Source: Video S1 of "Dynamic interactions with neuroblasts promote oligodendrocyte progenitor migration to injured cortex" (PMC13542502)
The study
The authors make a focal freeze injury in the neocortex of mouse pups at postnatal days 2–4 and use slice imaging and three-dimensional culture to study how OPCs behave after the injury.

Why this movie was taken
To observe OPCs directly in acute coronal brain slices (200 µm thick) from Olig2-CreER;R26R-tdTomato mice one day after injury. After tamoxifen, tdTomato (red) labels mainly Olig2-lineage cells. Left panel, "Contra": neocortex of the uninjured hemisphere. Right panel, "ipsi": neocortex of the injured hemisphere. Added overlays: coloured dots and lines are the positions and tracks of bipolar OPCs chosen for analysis; grey squares and lines mark representative multipolar OPCs, shown for comparison and not analysed. Confocal, 20× objective, one image every 12 min; the printed clock runs from 0 to 180 min. Scale bars 20 µm. The direction of the lesion is not marked in the frames.

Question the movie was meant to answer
How do bipolar and multipolar tdTomato+ cells behave over time in the injured and uninjured hemispheres, and does their behaviour differ between the two?

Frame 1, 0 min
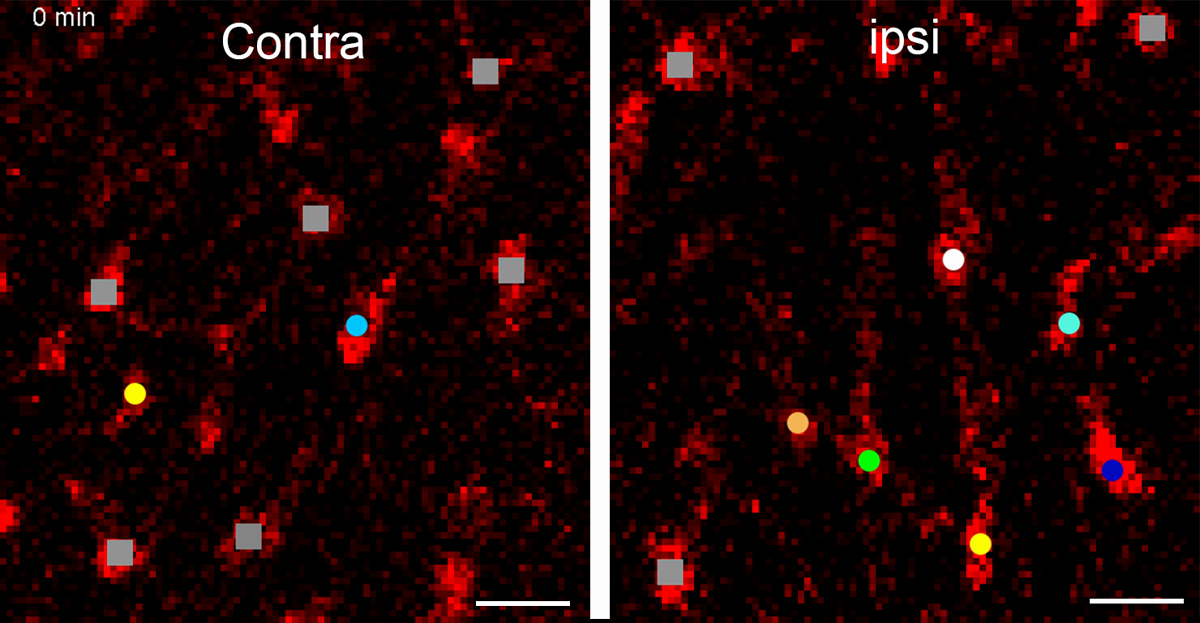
The neonatal cortex is still being populated by OPCs, and this experiment asks whether injury changes how they move. From other work, OPCs born in the ventricular germinal zones typically migrate with a simple, polarised shape, extending a leading process and pulling the soma after it. Once settled, they become multipolar, and their branches survey the tissue and help keep neighbours apart. Tamoxifen-induced Cre makes Olig2-lineage cells express cytosolic tdTomato, which fills somata and thicker processes. Marker expression alone does not prove OPC identity, since some neonatal astrocytes share this lineage.

One day after injury, both hemispheres contain scattered, separate tdTomato+ cells. On the injured side, several of the six marked bipolar cells are elongated, and faint processes run tens of micrometres from their somata along roughly the same axis. This suggests a shared guide, perhaps radial fibres, vessels or a lesion-derived cue, but the lesion's direction is unmarked. The uninjured side has two marked bipolar cells, one clearly elongated, among six multipolar examples. These cells were selected, so the counts do not measure frequency, and fine branches are barely resolved.

Shape suggests readiness to migrate but not movement. The next three hours will test whether somata advance, and whether bipolar cells outpace multipolar ones.

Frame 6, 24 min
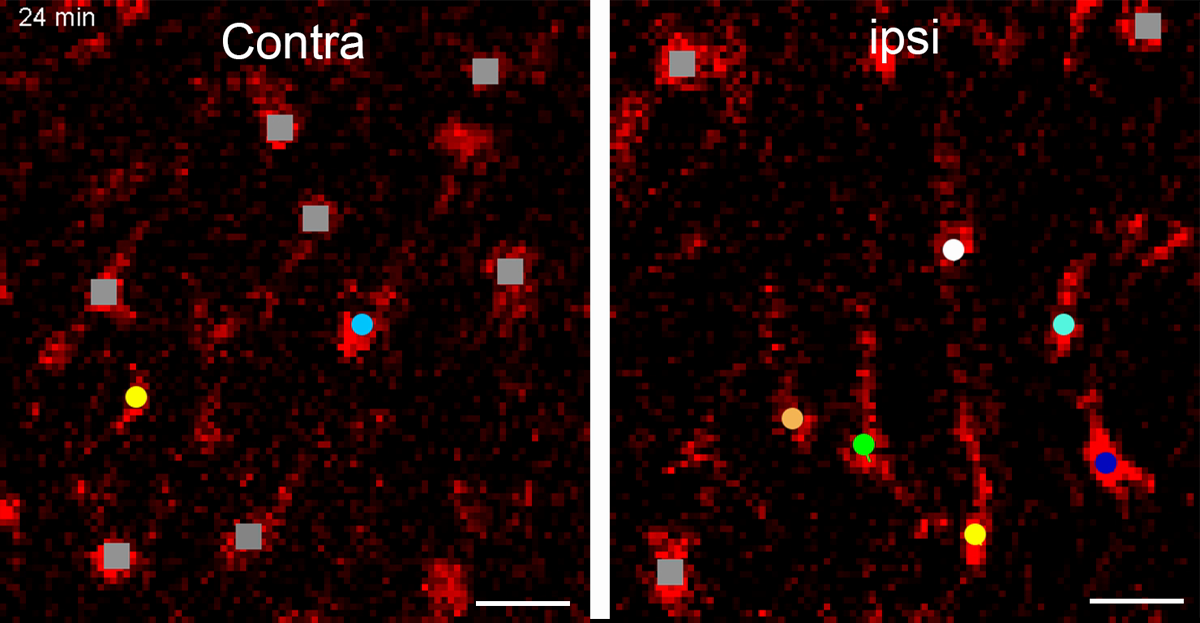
On the injured side, two bipolar OPCs that lie nearly in line have begun to advance, probably by pulling the soma along behind an anchored leading process. Their tracked positions move about 2 µm in 24 min and their tdTomato-filled bodies about 3 µm, toward the side where their long processes extend. A third cell has the longest tracked step, nearly 4 µm, but the rear edge of its body stays within about 1 µm of where it was, so that cell has not clearly moved. The others shift about 1–2 µm. Nearby multipolar cells move 1 µm or less, so slice drift explains little of this, although the smallest steps are below the roughly 1.4 µm resolution of the image.

The leading processes of two cells now look thinner and more continuous, reaching roughly 20 µm or more ahead of the soma. Another cell shows a clearer branch at its rear, so its polarity may still be adjusting. The shared direction strengthens the idea of a common guide or cue, without separating the two.

In the uninjured cortex, both bipolar cells shift by only about 1 µm, no more than the multipolar cells there. An elongated shape alone therefore does not ensure movement over this short interval.

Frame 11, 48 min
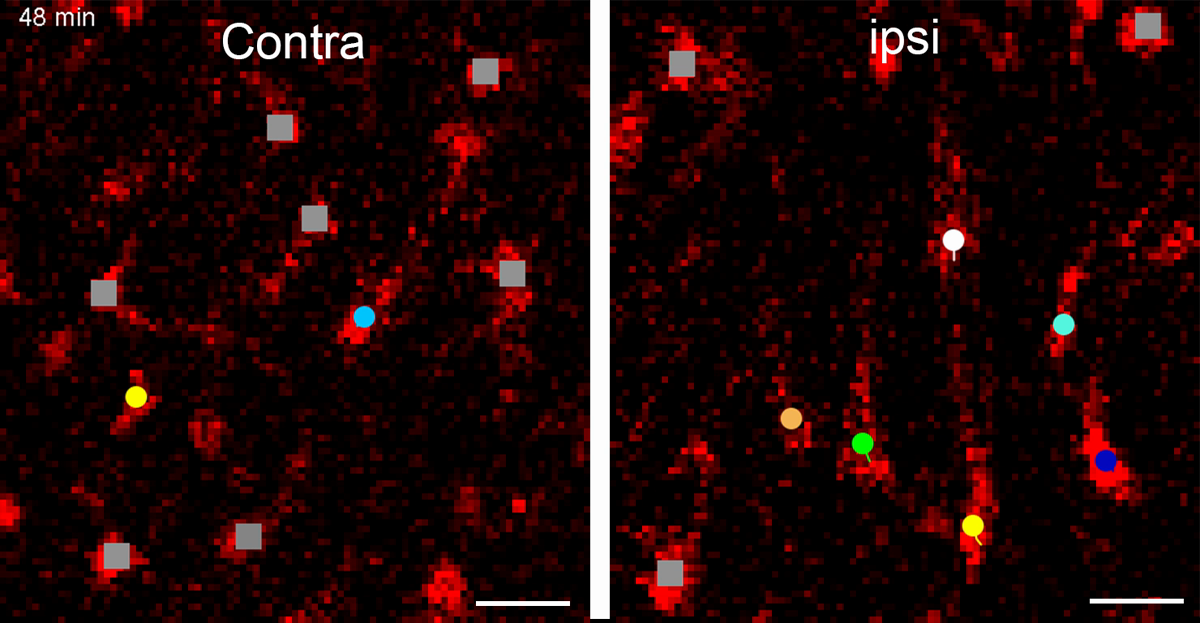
The aligned pair of bipolar OPCs keeps advancing in small, unsynchronised moves, which would fit saltatory migration: a leading process explores and grips, then the soma is pulled forward in a brief step. On the injured side these two each advance about 2 µm toward their long processes and have now covered about 4 µm. One of them stays still for the first 12 min and then steps, although moves this small are barely above the resolution, so the timing of single steps is uncertain. The cell whose track jumped first now holds still, and its body has not left its starting place. The other three barely move.

The most branched bipolar cell on this side keeps its soma in place while its rear branch appears to shorten, perhaps by retracting as polarity sharpens, although such a thin branch could also slip out of focus.

In the uninjured cortex, one bipolar OPC also steps nearly 2 µm along its process late in the interval, so motility is not unique to the injured side. Multipolar cells in both hemispheres shift by less than 1 µm, again arguing against slice drift.

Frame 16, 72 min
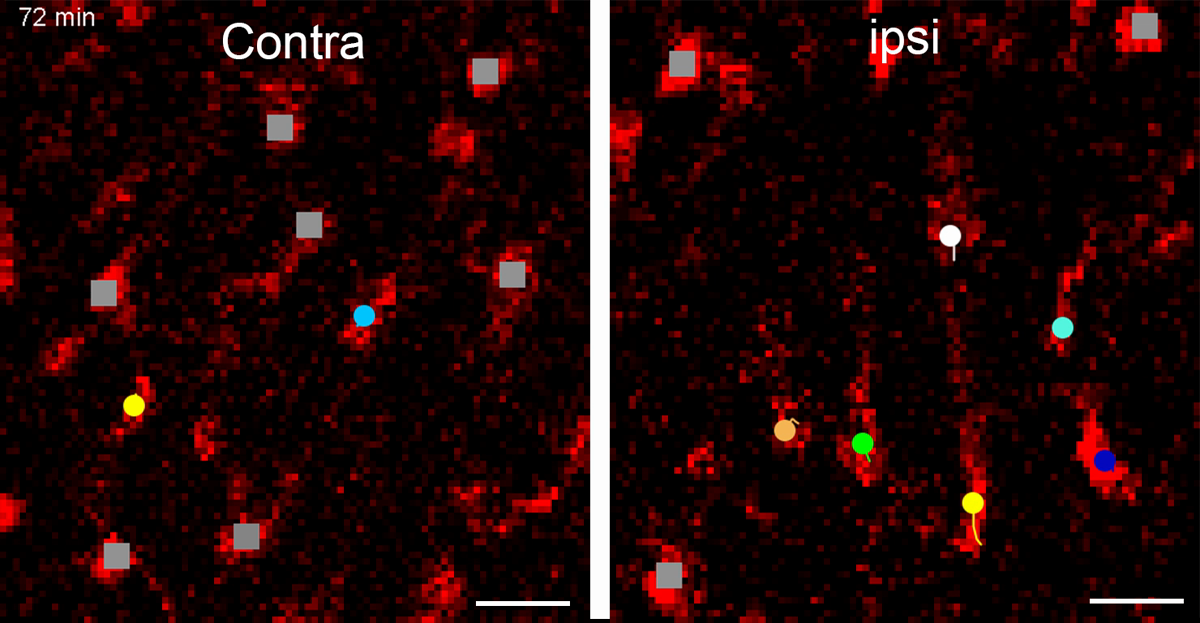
One OPC on the injured side is now migrating persistently while the others largely hold position. This lead cell advances about 2 µm and then nearly 3 µm toward its long process, and its tracked position is now some 9 µm from its start. Its rear edge has advanced less, about 7 µm, and tdTomato still extends behind the tracked centre, so the soma may be sliding forward before the trailing process is withdrawn, probably by actomyosin contraction from the rear.

Another, very dim bipolar cell is tracked about 3 µm backward and sideways after a 12 min pause, but its small tdTomato patch stays essentially where it was, so a true reversal is not shown. The branched cell has not moved, and its rear branch is still visible, so the shortening seen before has not clearly continued.

In the uninjured cortex, one bipolar cell shifts nearly 2 µm further along the direction it had already been creeping, toward its longer process, and is now 2.5 µm from its start. One multipolar cell there moves about as far with a similar heading, so slight tissue displacement may contribute and steps of this size are weak evidence for migration.

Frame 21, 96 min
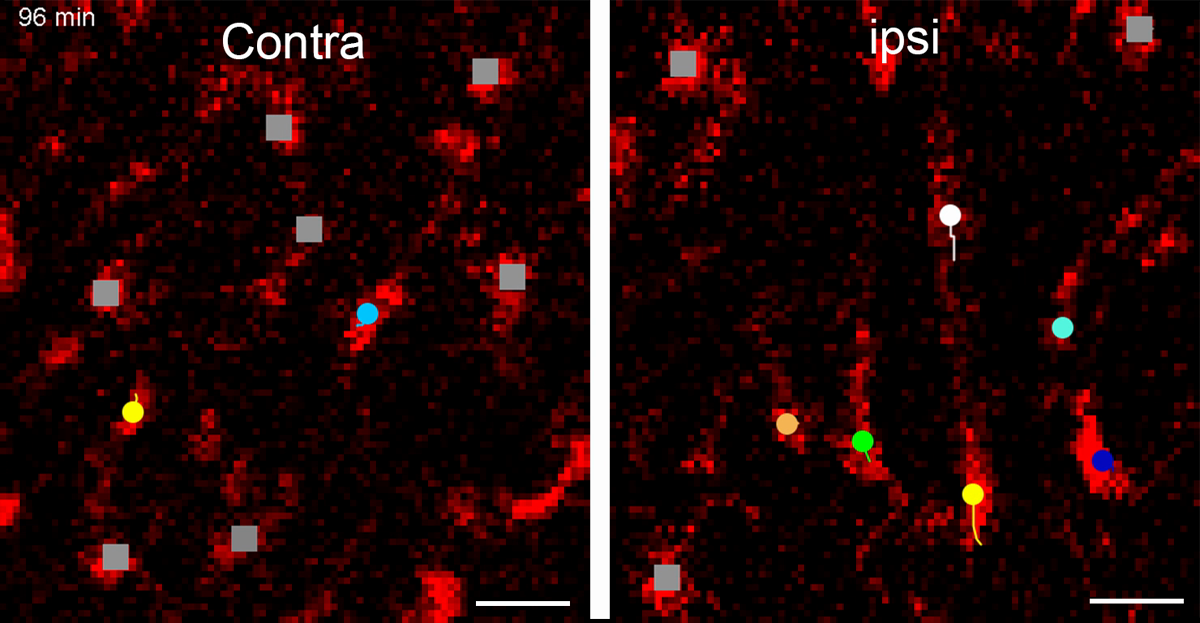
Two OPCs on the injured side now sustain directed migration in the same direction, and they lie almost in line with each other, as if sharing a radial fibre or vessel that these frames cannot show. One takes two steps of about 2 µm and is now nearly 10 µm from its start, with tdTomato extending ahead of it. The earlier leader pauses for 12 min, then advances about 2 µm to reach roughly 11 µm. This mix of pauses and steps fits saltatory pulling of the soma.

A third cell's soma hardly moves while its leading process looks more continuous, reaching about 25 µm ahead. The process may be exploring or holding without traction, or may simply be better focused. The dim cell's track moves forward slightly, but its body does not clearly follow. The branched cell stays in place and keeps its rear branch.

In the uninjured cortex, both bipolar cells shift only about 1 µm. At the edge of the field there, a curved process that was faint earlier brightens strongly by 96 min and now runs continuously to the border. A tdTomato+ cell outside the field may be extending into it, or the process may have come into focus.

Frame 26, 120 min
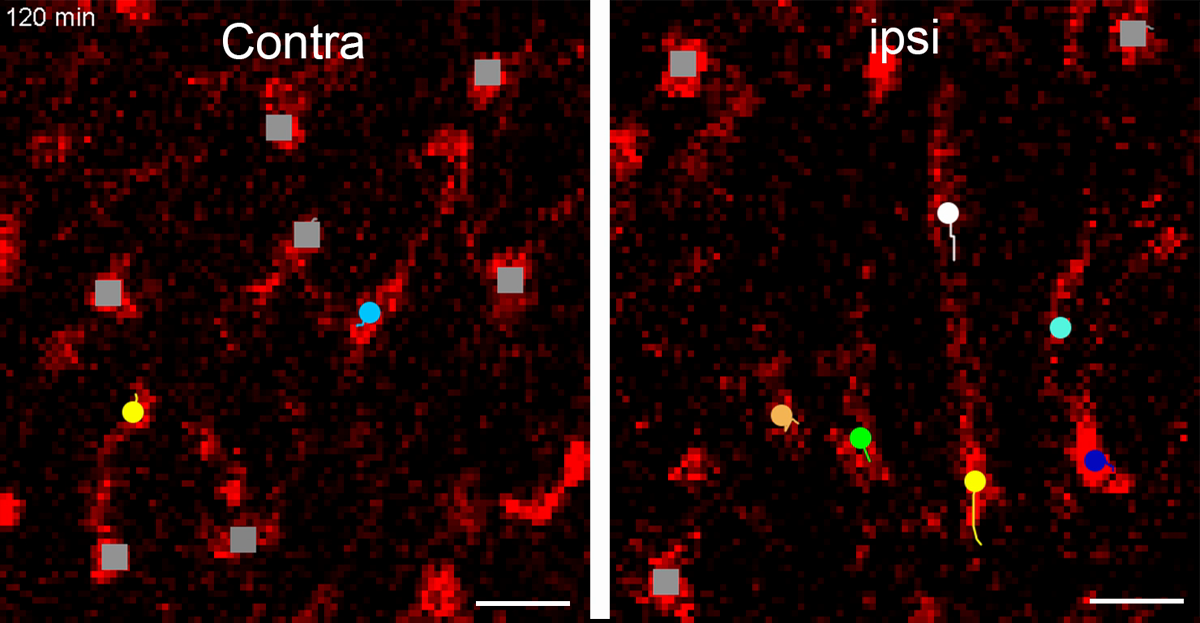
The lead OPC on the injured side keeps migrating persistently and now draws in its trailing end, while most of its neighbours hold position. Its soma advances about 1.3–1.5 µm in each 12 min interval and is now roughly 13 µm from its start, and its rear edge, which had lagged, moves forward by about 5 µm. Rear withdrawal catching up with the soma suggests that traction and rear contraction can overlap, so its movement is not always strictly saltatory. The cell ahead and nearly in line slows to under 1 µm, yet its leading process now appears more continuous, reaching nearly 30 µm ahead. It may be extending before the next pull, although better focus could also reveal it.

The dim bipolar cell's track moves forward almost 2 µm and then sideways, with little matching shift of its body. Another leading process that looked continuous has become fainter and fragmented while its soma barely moves, consistent with unsuccessful exploration or loss of focus.

In the uninjured cortex, one bipolar OPC shows a longer process, now an interrupted strand reaching toward a neighbouring tdTomato+ cell, but both somata move less than 1 µm. Multipolar cells shift up to about 1.6 µm without following the lead cell's direction, so only the lead cell's repeated steps clearly indicate migration here.

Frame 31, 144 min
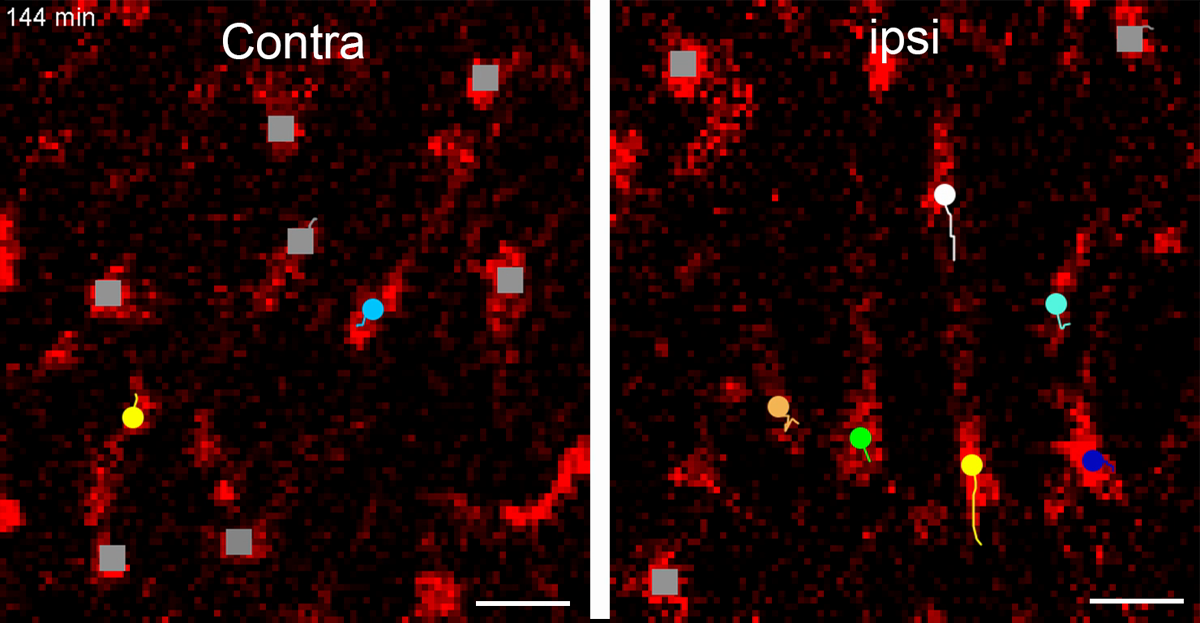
The aligned pair on the injured side migrates on together, and a third bipolar OPC that had stayed almost in place for two hours may be joining them. The late starter's track takes two steps of about 2.5 µm along its leading process, while tdTomato behind it dims, so a polarised cell may wait long before gaining traction, or part of the step may be redistributed signal.

The cell with the long process has resumed, advancing almost 4 µm to about 14 µm from its start. Its visible process is now shorter, supporting my earlier guess that extension precedes a pull, although the dim tip may simply have faded. The lead cell behind it reaches about 17 µm. The dim bipolar cell is tracked 2 µm forward, but faint tdTomato remains where its body was.

The branched cell stays in place and remodels instead: beside its old rear branch, a second branch appears on the other side of the soma and grows brighter. It may be shifting from a bipolar toward a multipolar form, although a process from below could also have come into focus.

In the uninjured cortex, both bipolar cells shift about 1 µm. Multipolar cells in both hemispheres move up to 1.5–2 µm, too little for drift to explain the pair's advance.

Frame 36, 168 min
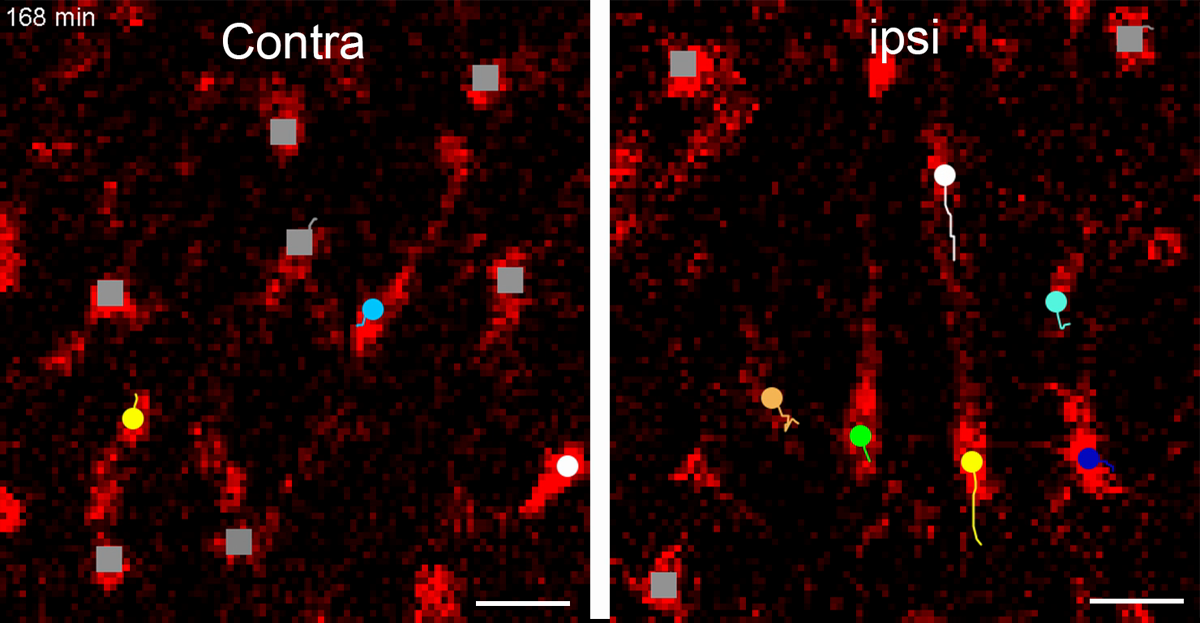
Migration on the injured side is now carried mainly by the front cell of the aligned pair, as expected if each OPC alternates between gripping and pulling on its own schedule. It takes two steps of about 2 µm and is now roughly 18 µm from its start, while the former leader behind it nearly stops, moving under 1 µm. tdTomato forms an almost continuous strand between them, probably the follower's leading process meeting the front cell's trailing one, although no contact is resolved. The late starter also stalls, so its run was brief. The dim bipolar cell's track steps about 2 µm forward after a wait.

Another cell keeps its soma still while its leading process looks continuous for nearly 30 µm, and at 168 min tdTomato gathers in a bright swelling at the base of that process. In migrating neurons such a swelling precedes movement of the nucleus, but it has been described as absent from migrating non-neuronal cells (PMC5532600), so its meaning in an OPC is open.

In the uninjured cortex, the two original bipolar somata stay put. A third, newly tracked cell lies at the field's edge, at the curved process seen there earlier; that process shortens and straightens by a few micrometres, but its tracked position does not advance. Polarised cells there can remodel without visible soma migration.

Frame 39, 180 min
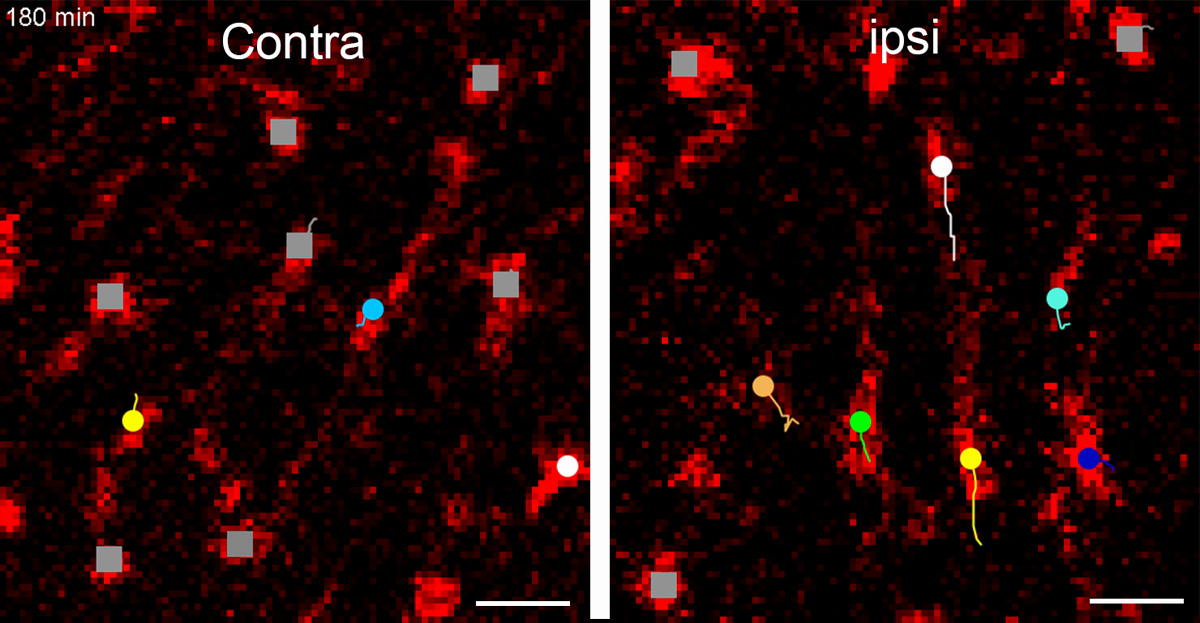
The front cell of the aligned OPC pair makes the last clear advance, about 2 µm, while the follower moves under 1 µm. The cell with the swollen leading process is tracked about 3 µm forward, but the swelling recedes and the rear edge of its body stays where it was, so this is better read as tdTomato shifting between soma and process than as a pull of the soma. The dim bipolar cell's track also moves about 3 µm, over signal too faint to confirm it. The late starter moves under 1 µm, although its process looks longer. The branched cell stays put and keeps its newer rear branch, while the old one is now short.

Over three hours, the injured side's bipolar tracks end about 20, 18, 11, 9, 6 and 6 µm from their starts. Only the first two, the aligned pair, have bodies that clearly travelled that far. The two original uninjured-side bipolar cells end about 5–6 µm away, similar to the largest multipolar displacements. Thus two injured-side cells clearly migrate, in one direction, and the others are uncertain or stationary. This fits an injury-induced cue, but selected cells and an unmarked lesion cannot establish attraction or rule out guidance by existing fibres or vessels.

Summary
In the neonatal cortex, tdTomato+ OPCs differ in how readily they translocate. At 0 min, bipolar cells on the injured side already have processes along a roughly common axis. Over 180 min, two that lie in line advance along it in unsynchronised steps and pauses. The rear cell moves ahead of its trailing end until about 72 min, draws that end in by 120 min and nearly stops after 144 min, while the front cell continues. They finish about 18 and 20 µm from their starts, or 6–7 µm/h. Two other tracks end 11 and 9 µm away, but one cell is too dim to confirm, and the other's body barely moves while tdTomato swells into its leading process at 168 min and recedes. A late starter is tracked about 5 µm forward between 120 and 144 min. The branched cell drifts sideways and gains a second rear branch from about 132 min. The original bipolar cells in uninjured cortex, and multipolar cells on both sides, shift by at most 5–7 µm. Probably, leading processes find grip and contractility then pulls the soma forward, but neither adhesion nor force is imaged.

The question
Partly answered. Two of six injured-side bipolar OPCs clearly migrate, in one direction; both original uninjured-side bipolar OPCs stay within about 5–6 µm of their starts, each creeping its own way. Multipolar cells largely hold position; the small displacement many share runs opposite to the migrating pair, so it does not explain their advance, but may account for part of one uninjured cell's. Comparing 0, 96, 144 and 180 min shows this best. The movie therefore suggests greater bipolar motility after injury. It cannot establish how general this is, because cells were selected, only two uninjured-side bipolar cells were followed throughout, the signal is dim and some tracks move farther than the cell bodies. With the lesion unmarked, the movie also cannot show that cells head toward it.

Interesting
1. The aligned injured-side pair stays about 57–62 µm apart while each cell advances about 18–20 µm. They may share a guide or signal to each other, or the match may be chance. The spacing is fairly certain, the coupling weak. Label vessels and radial fibres, measure many pairs, and ablate one partner.

2. From about 108 min, and almost continuously by 180 min, a strand about 35 µm long joins an uninjured-side bipolar cell to another tdTomato+ cell, while its soma moves only about 5 µm in three hours. Process growth may be separable from soma traction, or better focus may have joined two cells' processes, since traces of the strand appear as early as 36 min. Confidence is moderate to low; sparse membrane labelling with denser z-stacks would tell.

3. A curved process at the uninjured field's edge is faint from about 60 min, bright by 96 min, and shorter by 180 min; a cell is tracked there from 156 min without advancing. Uninjured cortex may contain a more dynamic cell than the two original tracks suggest, or this cell may have entered focus. Its appearance is certain, migration is not. Wider volumetric imaging and unbiased tracking would test this.

